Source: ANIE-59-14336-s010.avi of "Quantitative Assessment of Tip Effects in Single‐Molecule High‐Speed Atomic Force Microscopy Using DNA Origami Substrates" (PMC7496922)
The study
The authors use triangular DNA origami carrying biotin to measure whether the rapidly scanned AFM tip affects streptavidin-biotin binding. Each triangle has six binding sites: a single biotin in the centre of each of its three trapezoids (monodentate) and a biotin pair at one corner of each trapezoid (bidentate). They vary line rate (10-70 Hz) and set point ratio (0.7, 0.8 or 0.9).

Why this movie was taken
It is one recording of the scan-setting series. Origami on mica were incubated with excess streptavidin for at least 1 h, then imaged continuously in liquid for about 10 min. There are no cells or fluorescent markers; colour presumably shows height, brighter being higher. Bound streptavidin appears as spots on the triangles. Single panel, 1 × 1 µm, free amplitude 3.3 nm. The clock runs from 12 to 601 s, about 12.8 s per frame, which fits 512 lines at 40 Hz; the set point ratio is uncertain. Scale bar 200 nm.

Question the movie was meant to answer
Does streptavidin occupancy of the single-biotin and paired-biotin sites change during continuous scanning at this setting, and if so how?

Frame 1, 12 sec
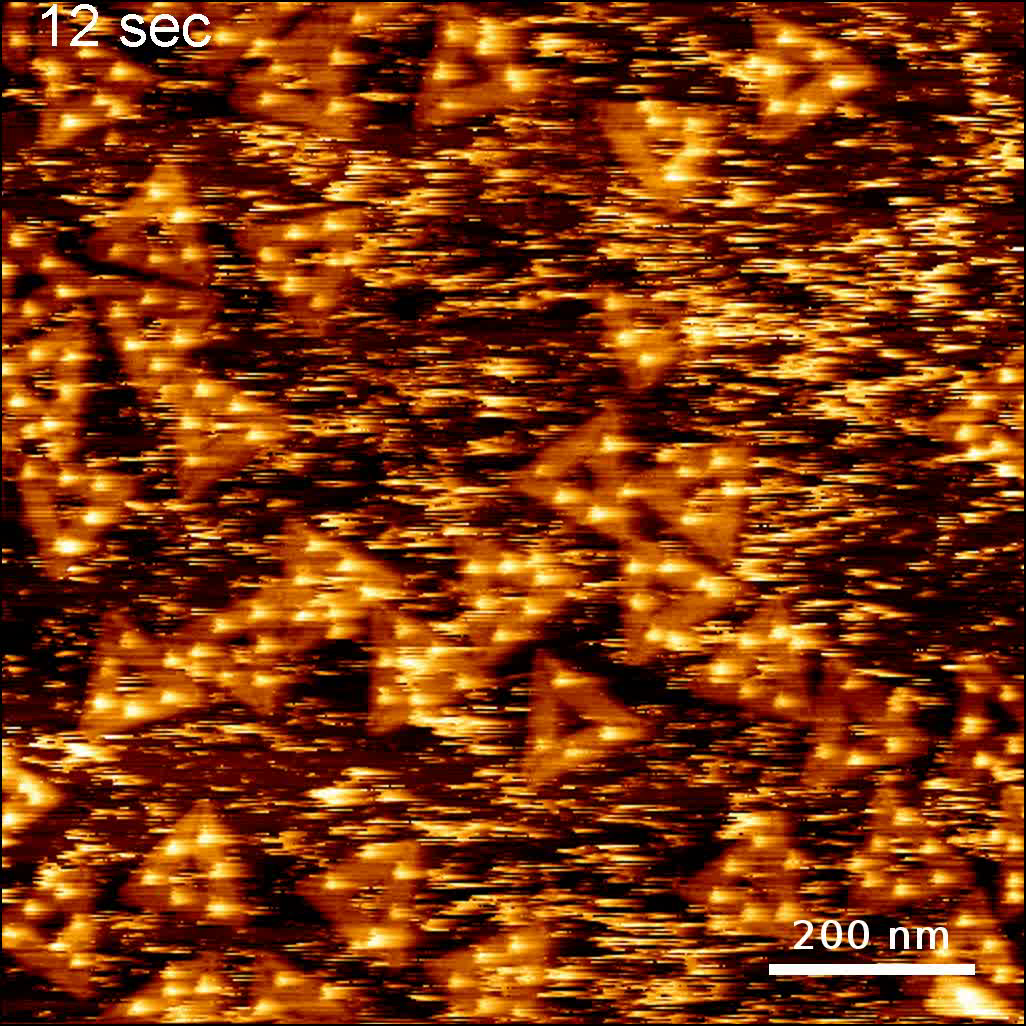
Each triangle is a folded DNA origami, held on the mica probably by divalent cations bridging its phosphates to the negatively charged surface. Its three trapezoids each present one central biotin and a biotin pair at a corner. Streptavidin is a tetramer with four biotin pockets, so it can grip a single biotin through one pocket or a pair through two. In bulk solution, even the one-pocket bond typically lasts hours to days, and after losing one bond of a pair the protein would stay tethered and could rebind. The experiment asks whether repeated taps and lateral pushes from the tip shorten these lifetimes, or whether excess streptavidin refills emptied sites.

At 12 s the origami are already heavily loaded: many triangles carry several compact, raised streptavidins, with up to about six resolved on the clearest ones. Occupancy is not complete, since the isolated triangle below the centre shows only three or four, so some sites are empty, damaged or unresolved. Between the triangles, short streaks along the scan lines probably come from unbound streptavidin that moves on the mica faster than the tip can image it, although unstable tip tracking could add to them. The spots on the origami hold their shape over successive lines, as expected for anchored protein. One frame cannot yet show loss or rebinding.

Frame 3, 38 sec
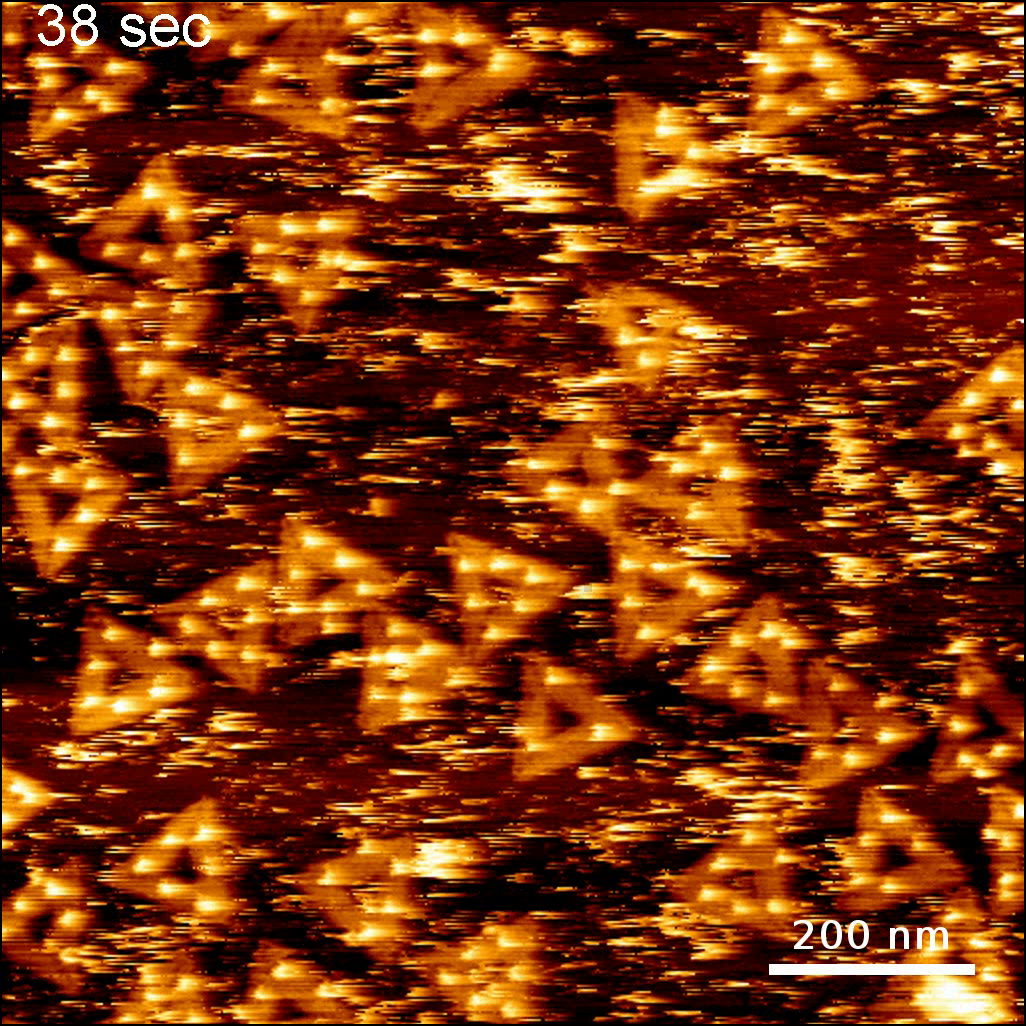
The streptavidin-biotin bonds mostly hold through these first scans, while the weaker contacts with mica give way. In the touching pair at the centre, the left triangle keeps the same five streptavidins. Its right neighbour pivots on the mica by about 10° between 12 and 25 s and carries its four proteins round with it, and the triangle near the upper right turns as well. Biotin anchors therefore survive movement of the whole origami, which probably slides when tip pushes or thermal motion loosen its cation bridges.

One protein does leave. The isolated triangle has four at 12 s but three from 25 s: the one midway along its lower trapezoid, the single-biotin position, is gone while its neighbour at the corner stays. The three that remain sit in threefold symmetry about 40 nm from the triangle's centre, as expected for the corner pairs, whereas the lost one lay nearer, at about 30 nm.

Streaks between the origami thin out and gather into patches, consistent with the tip sweeping loosely adsorbed streptavidin aside or off the mica. Steadier tip tracking could also reduce them. The emptied position does not refill by 38 s despite this nearby protein.

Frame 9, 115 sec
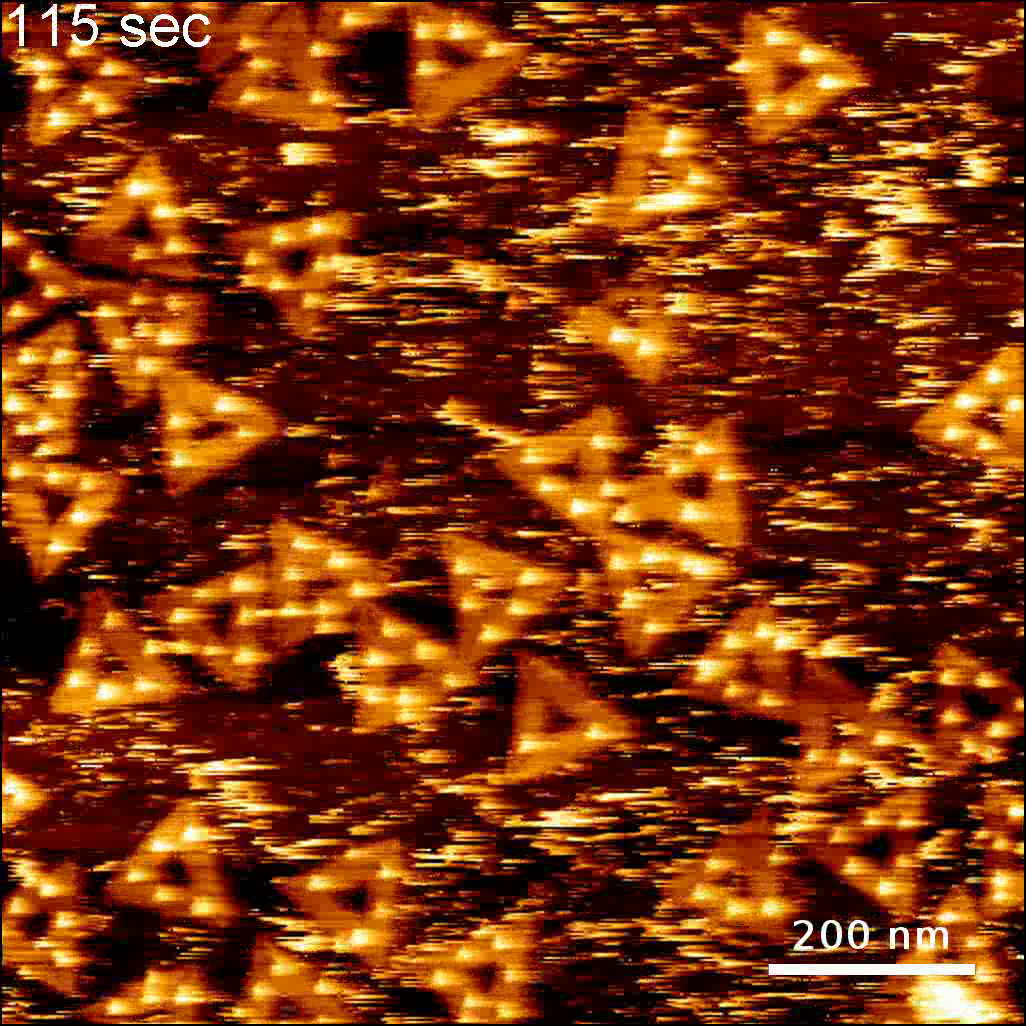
Individual streptavidins now come and go at fixed sites while most stay bound. The right member of the central pair loses the protein midway along its outer trapezoid, a single-biotin position, between 63 and 76 s. The site is bare through 102 s and occupied again at 115 s, and its three neighbours stay clear throughout. The triangle below the pair misses one mid-trapezoid protein at 89 s only. Corner sites also empty: the isolated triangle's upper-corner protein is absent from 89 s, and by 115 s so is the one at the upper-left corner of the left-cluster triangle that points toward the field centre. Both are probably paired-biotin sites. Because neighbouring proteins on the same frames remain sharp, these are losses rather than weak imaging, and the refilling shows that the biotin survived and that loose streptavidin can rebind.

The left member of the central pair keeps all five, and the triangle near the upper left still carries about six. The triangle left of the large aggregate near the lower right ends up pointing the opposite way with several proteins aboard, so mica contact still yields readily. The triangle above the central pair keeps two spots, but loose material blurs its other side.

Mobile patches form and disperse without steady decline, leaving a supply for rebinding.

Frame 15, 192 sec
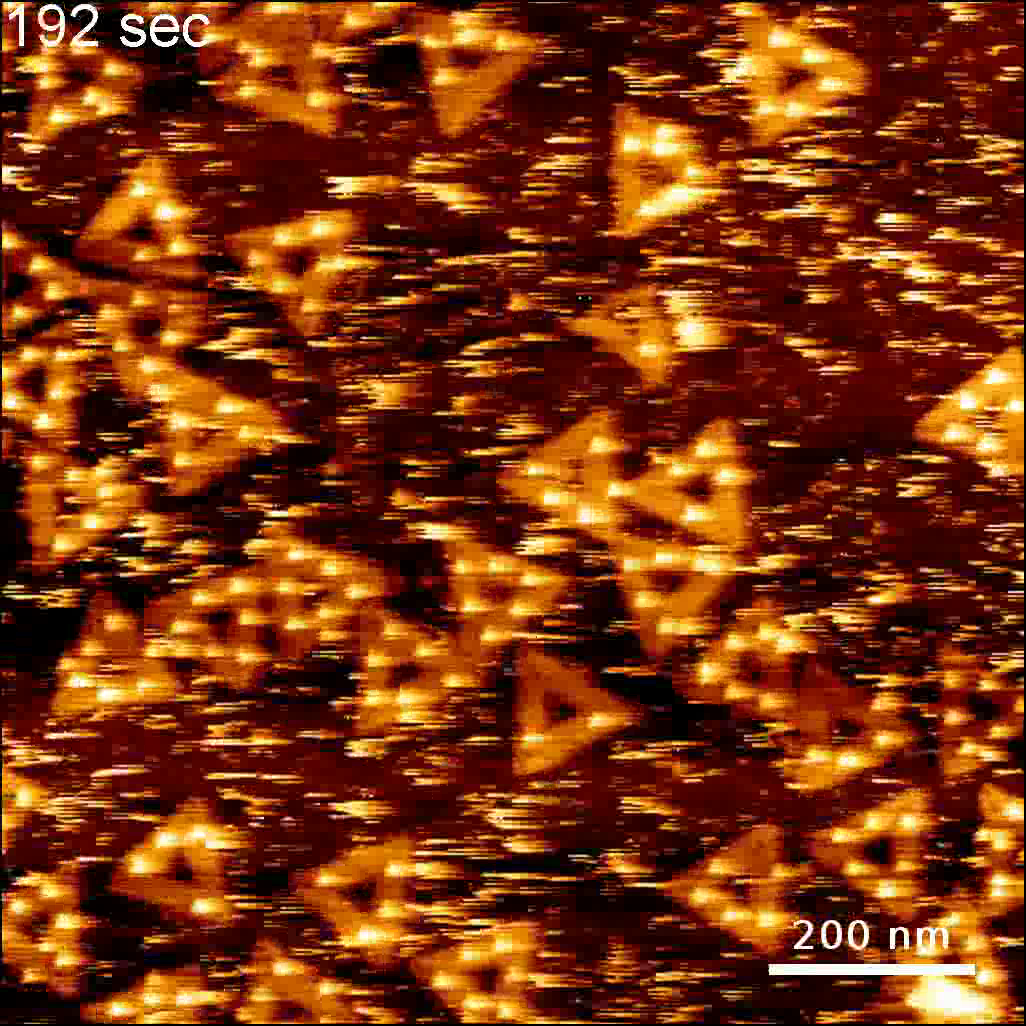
Binding sites continue to exchange streptavidin while the origami turn on the mica. The isolated triangle's upper-corner protein is back from 128 to 166 s, then absent again from 179 s. One corner site has thus emptied, refilled and emptied within about 100 s, with the other two corner proteins present throughout. Perhaps one biotin of that pair is missing, which would leave a single bond to fail. The corner site on the left-cluster triangle that emptied by 115 s is still bare at 192 s.

The triangle above the central pair had two clear proteins up to 128 s and shows only one by 153 s, with a mobile patch against its other side. The upper-right triangle gains one: a compact spot appears near its upper-left corner at 179 s, where the frame was bare at 166 s in the same orientation, and it persists. The right member of the central pair keeps its refilled site, and the left keeps about five.

A triangle at the top edge swings round to point downward, and one near the left edge also turns with several proteins aboard. Loss and gain now occur on different triangles in the same interval, so a steady total would hide turnover.

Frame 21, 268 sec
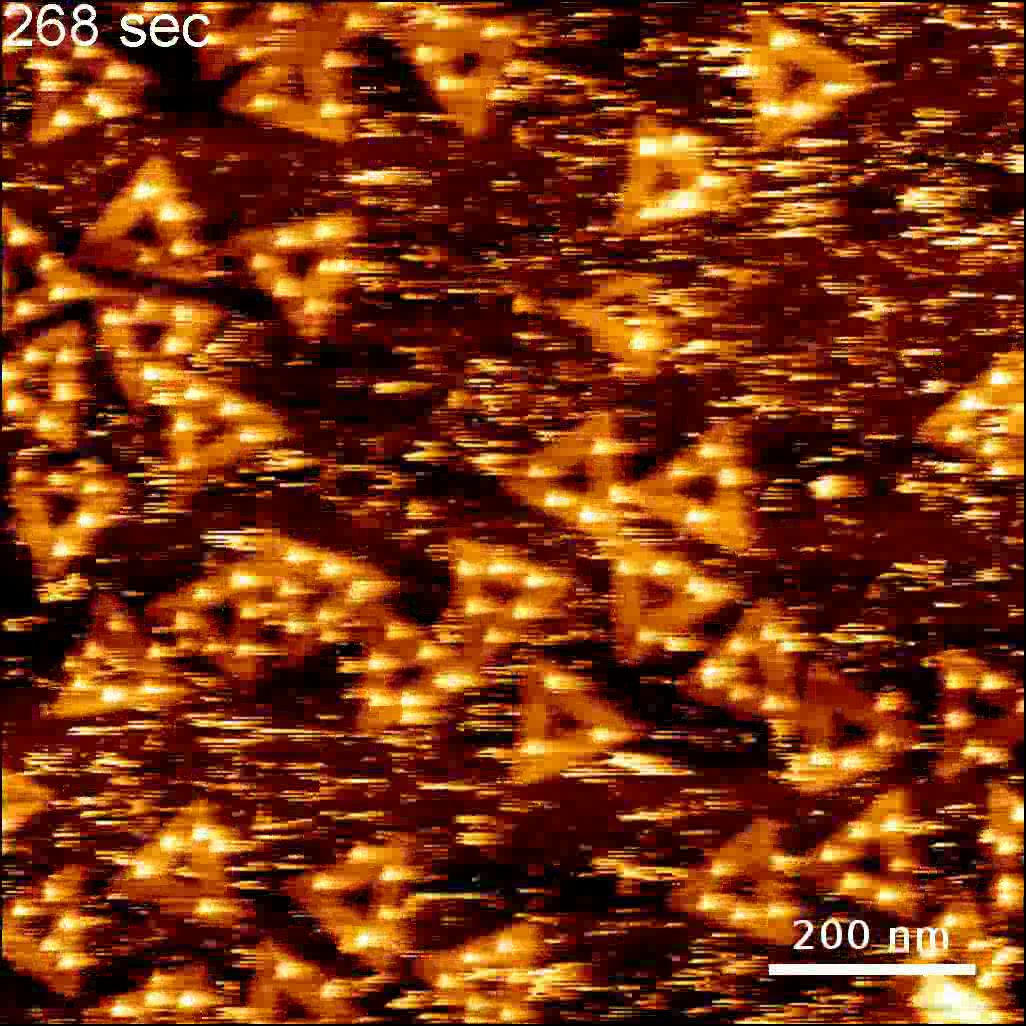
Exchange at single sites is now the main change. Two emptied corner sites are occupied again at 217 s: the isolated triangle's upper corner and the left-cluster triangle's upper-left corner, the latter after about 100 s bare. Meanwhile two single-biotin positions empty. The triangle below the central pair loses the protein midway along its left trapezoid between 217 and 230 s, and the triangle at the top edge beside the upper-right one loses a mid-trapezoid protein by 256 s. Both sites stay bare at 268 s while the proteins beside them remain sharp, so the frames are imaged well and the proteins have left. Loss and refilling nearly cancel, which is why the field looks unchanged.

Origami motion continues. The triangle below the pair turns by only about 10–15° and stays beside its neighbours; one near the left edge turns to point down with several proteins aboard. The upper-right triangle swings round and is back near its 192 s orientation by 268 s, although threefold symmetry could hide a larger turn.

The triangle above the central pair loses the mobile patch along its side by about 256 s and then shows one clear protein, so the patch was probably loosely gathered streptavidin.

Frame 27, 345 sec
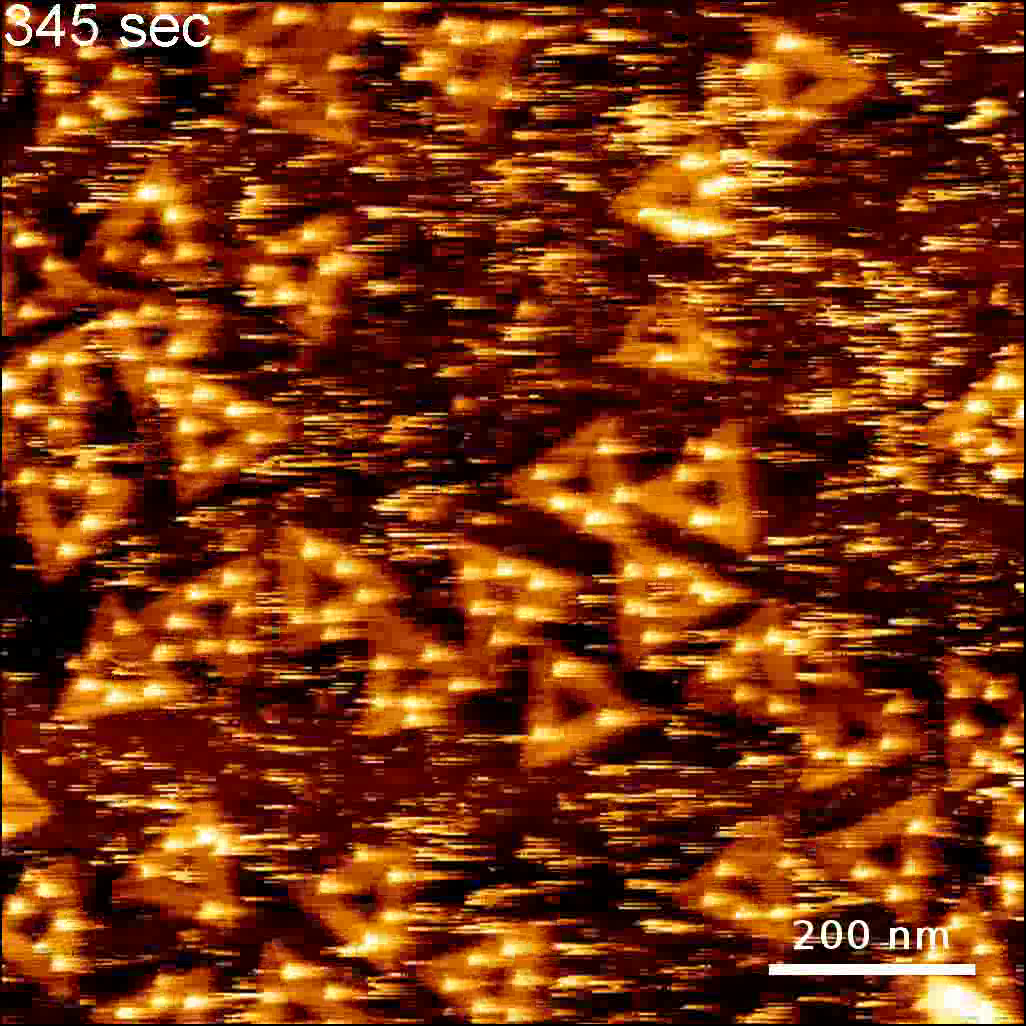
Turnover touches both site types here. On the right member of the central pair, one single-biotin site is empty at 294–307 s and refills by 320 s, just as a second one empties; that second site, which had already emptied and refilled once, is still bare at 345 s, leaving three proteins. The top-edge triangle loses its right-corner protein by 281 s, probably from a paired site. Against these losses, the mid-trapezoid site emptied on the triangle below the pair fills again at 345 s after about 115 s, and the left-cluster triangle gains a protein at 294 s in a single-biotin position that had been empty since 12 s. That biotin was therefore present all along, merely unoccupied or blocked. The triangle above the pair carries a second compact spot by 320 s.

Mica contacts also yield. The six-protein triangle near the upper left blurs around 281 s and turns by roughly 15–20° with all six aboard. The poorly loaded triangle above the pair reverses direction between 320 and 332 s, so loading is not what frees an origami from mica. The isolated triangle keeps its upper-corner protein.

Mobile streptavidin becomes more abundant in the upper half, especially around the upper-right triangle, whose bright side cannot be scored.

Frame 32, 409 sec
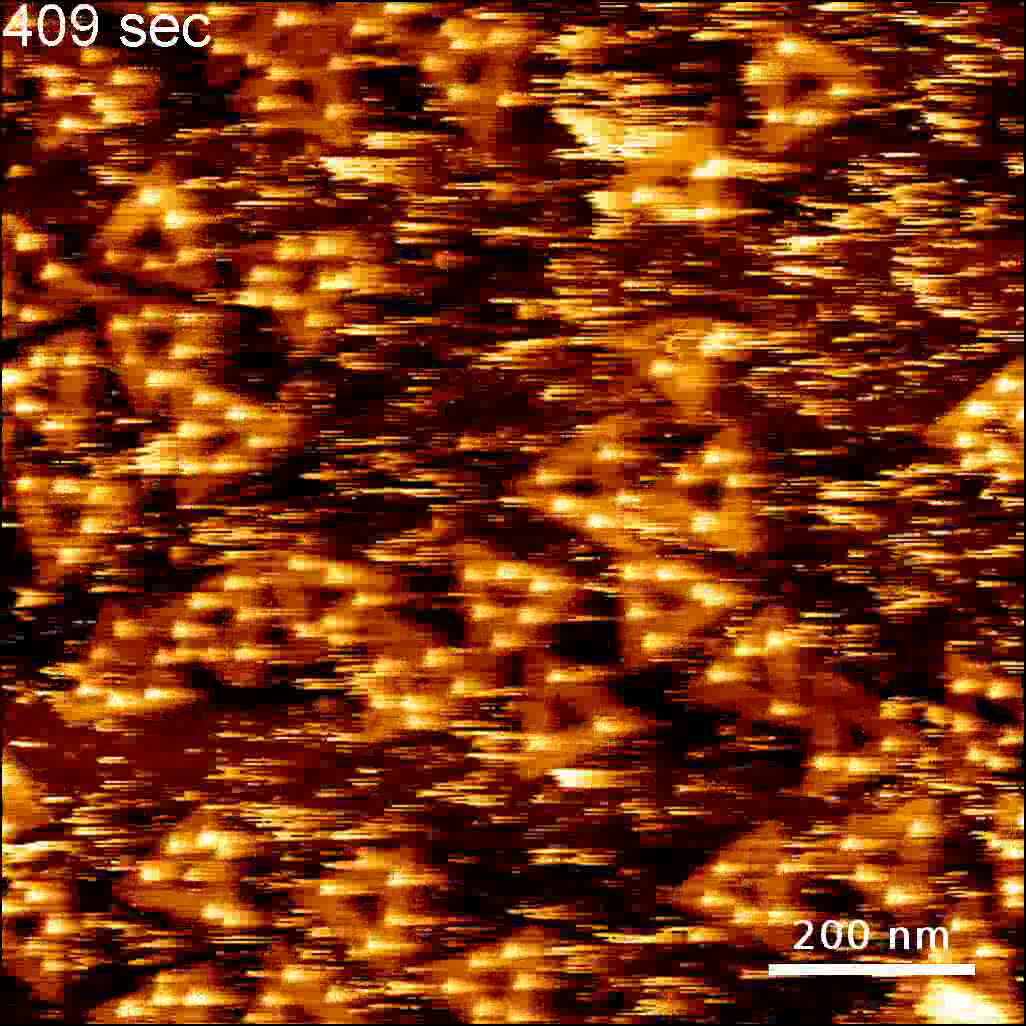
Two emptied sites refill as the least loaded origami keeps slipping on the mica. The right member of the central pair regains its bare mid-trapezoid protein at 358 s, its second refilling there, and again carries four beside its neighbour's five. The top-edge triangle regains its right-corner protein at 371 s after about 90 s bare, although its lost mid-trapezoid protein does not return. Rebinding at the same positions means that those biotin strands were not torn out with the protein; a site that stays bare may have lost its strand or be blocked.

The triangle above the central pair swings from resting on one side to pointing down by 371 s, then left, then down again by 409 s. It keeps one clear protein and, from 371 s, carries a second raised feature near another corner. That could be streptavidin rebinding, but its streaky, changing outline fits loosely trapped protein equally well.

The upper-right triangle keeps its bright side until about 396 s, then appears turned at 409 s, with bright material on a different side and discrete spots where the patch lay. The patch was therefore probably mostly mobile streptavidin gathered against the frame. The isolated triangle keeps all three corner proteins.

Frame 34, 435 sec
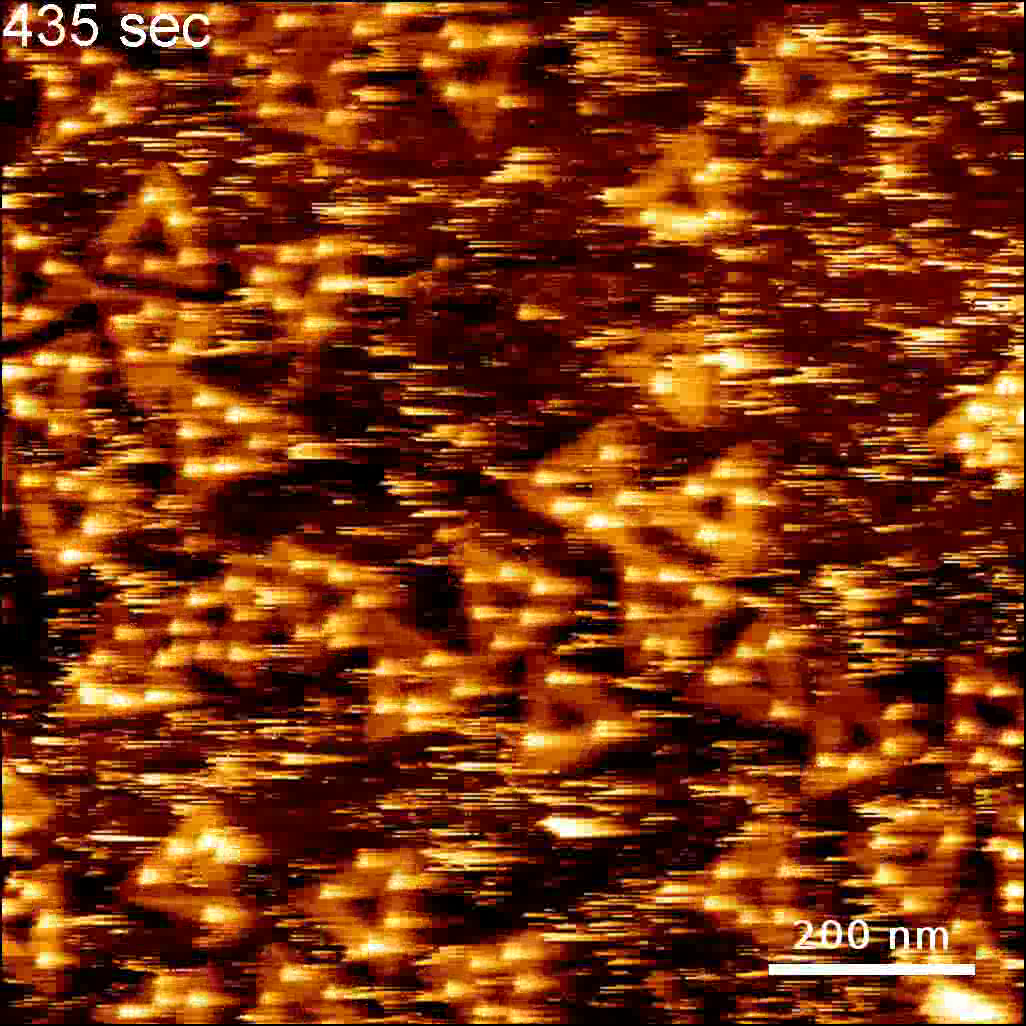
The streptavidins again stay on the origami while loosely held protein moves around them; no site on the best-resolved triangles empties or fills in these two scans. The upper-right triangle sheds the bright patch along its upper-left side by 422 s, and by 435 s it points up with its central hole open and its frame largely exposed. This supports that patch having been mobile streptavidin. The lower side stays bright, so its occupancy cannot be counted. A band of similar material farther right at 422 s breaks up by 435 s, which fits redistribution better than steady removal.

The poorly loaded triangle above the central pair stops turning and keeps both raised features in all three scans. That makes a second bound streptavidin somewhat more plausible than at 409 s, though streaks and a filled-in centre still leave trapped protein possible.

The triangle above the scale bar blurs and appears to turn by 435 s with several proteins aboard. The isolated triangle's upper-corner spot dims at 422 s and is clear by 435 s, but it never falls to the level of a bare site, so the dip was probably imaging rather than loss.

